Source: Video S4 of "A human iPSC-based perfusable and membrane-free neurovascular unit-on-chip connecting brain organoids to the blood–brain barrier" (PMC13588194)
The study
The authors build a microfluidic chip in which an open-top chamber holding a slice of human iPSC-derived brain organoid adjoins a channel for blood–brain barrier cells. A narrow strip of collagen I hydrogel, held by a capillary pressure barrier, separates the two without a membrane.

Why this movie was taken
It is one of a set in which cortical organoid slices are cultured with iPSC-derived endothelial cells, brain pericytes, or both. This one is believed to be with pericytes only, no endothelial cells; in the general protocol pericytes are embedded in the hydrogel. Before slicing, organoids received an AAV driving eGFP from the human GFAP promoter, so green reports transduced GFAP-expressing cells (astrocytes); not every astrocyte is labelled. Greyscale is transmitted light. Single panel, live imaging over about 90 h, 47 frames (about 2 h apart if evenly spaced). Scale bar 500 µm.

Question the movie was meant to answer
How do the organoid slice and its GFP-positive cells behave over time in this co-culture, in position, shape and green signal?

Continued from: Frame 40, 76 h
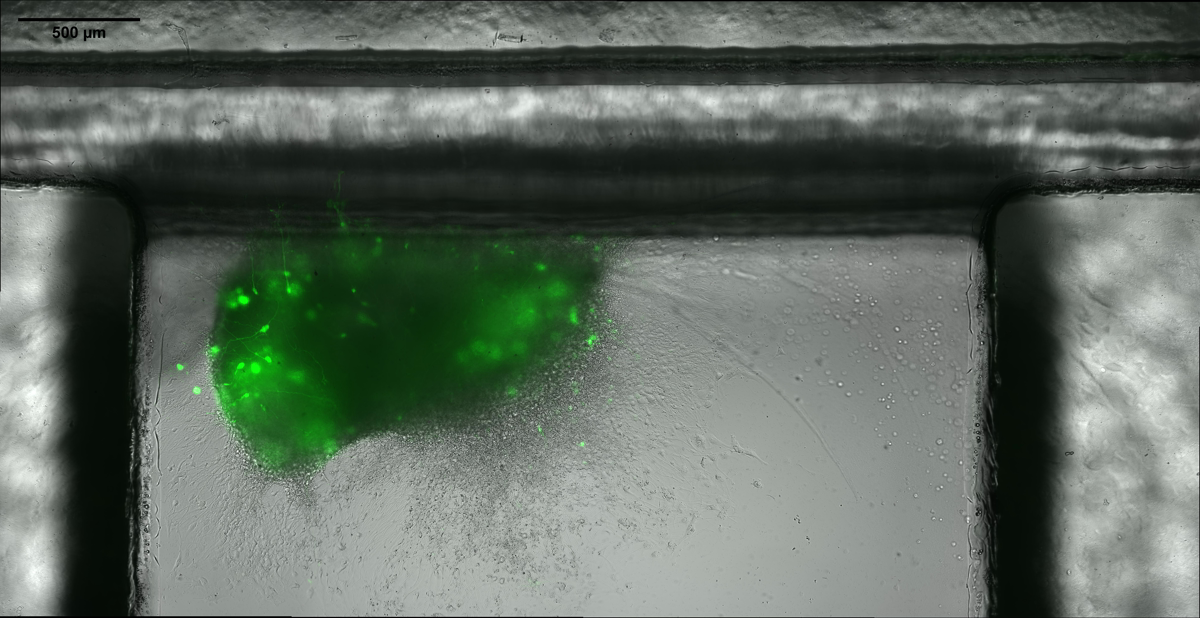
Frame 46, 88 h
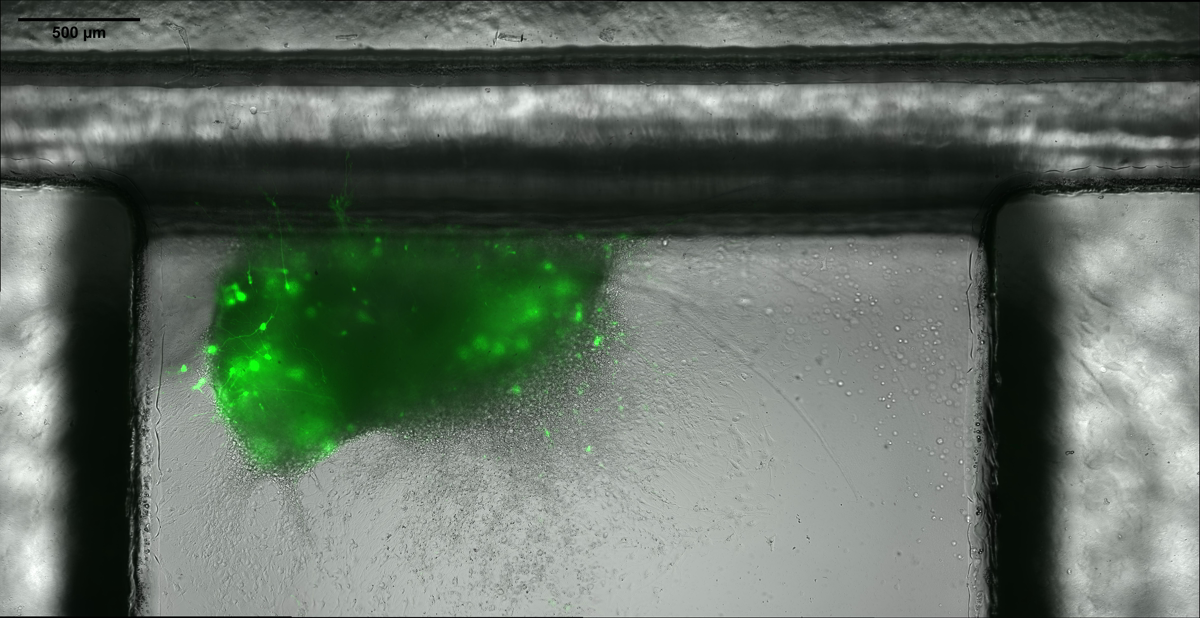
The slice body has almost stopped spreading while the cells it released keep advancing. The anchored lobe's flank moves no more than about 25 µm and its inner labelled skirt cells creep outward by about 15-35 µm, so traction on the body has probably weakened or sheet tension now balances it. Farther out, labelled cells move 55-105 µm, and the front of the cell sheet gains roughly 150 µm and crosses the curved line on the chamber floor toward the round bodies. Outward migration therefore continues at the edge.

Beneath the GFAP-rich lobe, a dense cord lengthens gradually by roughly 100-150 µm into the chamber and a thin spike appears beside it by 84 h. This is probably chain migration or bundled neurites, where anchors failed earlier; it shows no clear eGFP.

On the gel side, the boundary astrocyte's arbor becomes more branched while a faint strand reaches perhaps 50-100 µm farther, and the neighbour's process also lengthens and tilts. This supports continued exploration, still without proof of pericyte contact.

Outside the GFAP-rich lobe, the rounded labelled body stops its return and elongates by 80 h, suggesting renewed adhesion. The distant round bodies remain unspread, so they are unlikely to be healthy, matrix-engaged pericytes.

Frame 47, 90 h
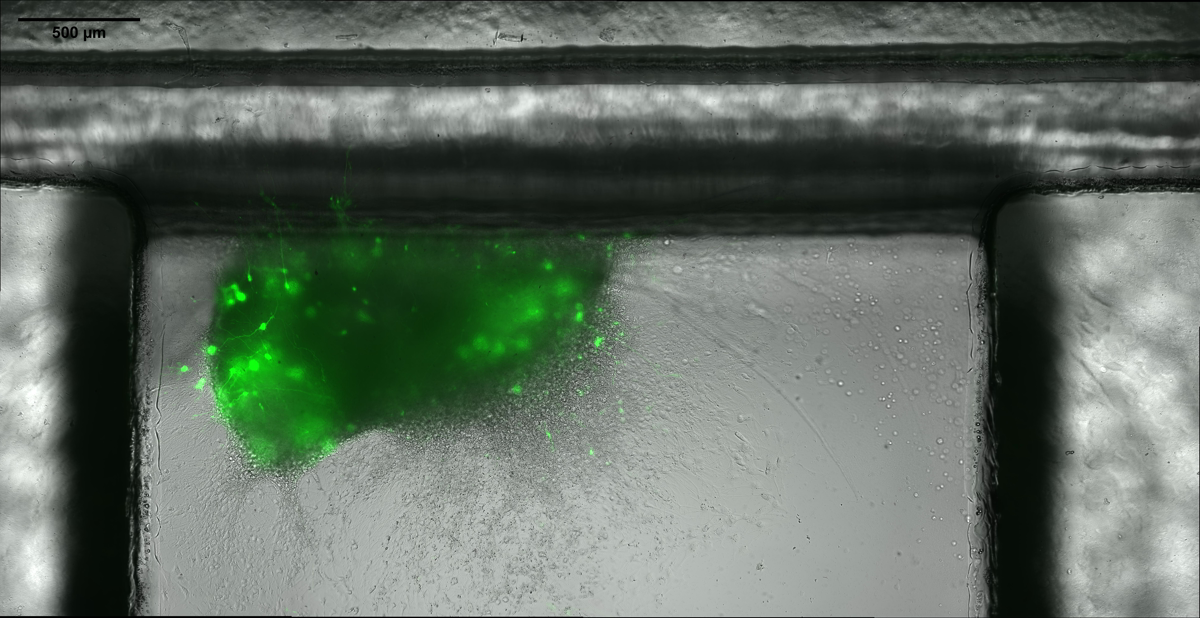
Little changes in these last two hours, and the pace matches the preceding half day: the slice body is nearly still while its outer cells creep on. Labelled astrocyte bodies inside the slice hold position, and eGFP stays similar. On the anchored lobe, most labelled skirt cells move only about 5-10 µm and a few of the outer ones 15-20 µm, close to measurement error over so short a time. The cord beneath the GFAP-rich lobe stays attached but looks slightly broader and looser, as if its cells are spreading onto the floor rather than lengthening the cord further.

Beyond the gel-side edge, the neighbouring astrocyte's terminal processes reorient and look more branched, while the boundary astrocyte's arbor persists and its longest strand extends slightly, now more than 300 µm from the cell body. Fine processes therefore probably keep remodelling after the body stops. The labelled bodies outside the slice hardly move. The movie ends with labelled cells outside the slice and processes beyond its gel-side edge, but shows neither pericyte contact nor pericyte-directed attraction.

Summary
The slice behaves as a contractile tissue that anchors to the chamber floor, releases cells and flattens, while its astrocytes extend processes from early on. A small tuft of cells is already out at 0 h; by 12 h, cells without clear eGFP line the open-chamber margin and the body has shifted toward the gel. Outgrowth continued to 25 h, then partly collapsed at 27-29 h as the GFAP-rich lobe lost its floor anchors. The other lobe spread along the gel side throughout, and the GFAP-rich lobe regrew a fringe from about 45-53 h. Spreading of the slice body slowed from about 65 h and had almost stopped by 88-90 h, but the sheet of released cells kept advancing.

Most labelled astrocyte bodies kept their places within the tissue. A labelled process reached about 95 µm past the gel-side edge by 12 h and folded; longer ones grew there from 55 h, to over 300 µm by 90 h. On the floor beside the GFAP-rich lobe, a labelled cell left the tissue at about 33-35 h and a neighbouring process grew to about 215 µm by 67 h, then vanished at 72 h as a round labelled body appeared. eGFP in the GFAP-rich lobe rose about 2.5-fold over 0-25 h and again over 27-90 h, probably through reporter accumulation, with tissue thinning, focus or higher GFAP promoter activity also possible.

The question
The movie answers this partly. Position and shape are fairly clear: the slice shifts toward the gel by 25 h, spreads unevenly by 41 h and is flattened along the gel side by 65-90 h. GFAP-positive cells mostly stay within the tissue, but some lie outside it from about 35 h, and processes reach beyond the gel-side edge at 12, 65 and 90 h. Signal clearly increases from 0 to 90 h, though brightness cannot be compared directly across the imaging break at 25-27 h, and the cause cannot be separated.

The movie does not show whether pericytes drive any of this. They are unlabelled, the co-culture type is uncertain, no pericyte-free control is shown, and one focal plane cannot prove entry into collagen.

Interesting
First, labelled cells grow long processes on both surfaces: over 300 µm on the gel side and about 215 µm across the bare floor. The gel-side ones persist and branch from stationary bodies, whereas the floor one was lost within two hours as a cell rounded up. Collagen may therefore stabilise processes rather than trigger them; with one or two cells on each side this is a guess. Confocal tracking beside collagen, with and without pericytes, would test it.

Second, cells without clear eGFP emerge first, more than a day before a labelled cell clearly crosses the edge. They may be progenitors, neurons or other glia that prepare a path, or astrocytes missed by the AAV, and some labelled cells could be radial glia, which also express GFAP (PMC11660530). The order among visible cells is clear, but a pioneer role is a guess. Staining for SOX2, neuronal and astrocyte markers, plus a ubiquitous label, would help.

Third, outgrowth collapses at 27 h as the chamber jumps, illumination changes and loose debris disappears, yet one lobe holds. The field also jumps at this time in three other movies of the set, and loose debris vanishes in one of them, so routine handling such as a medium change is very likely, and its shear acting on tensed, unevenly adherent tissue is my favoured cause. Undisturbed chips, myosin inhibition and laminin coating could separate shear, tension and adhesion.

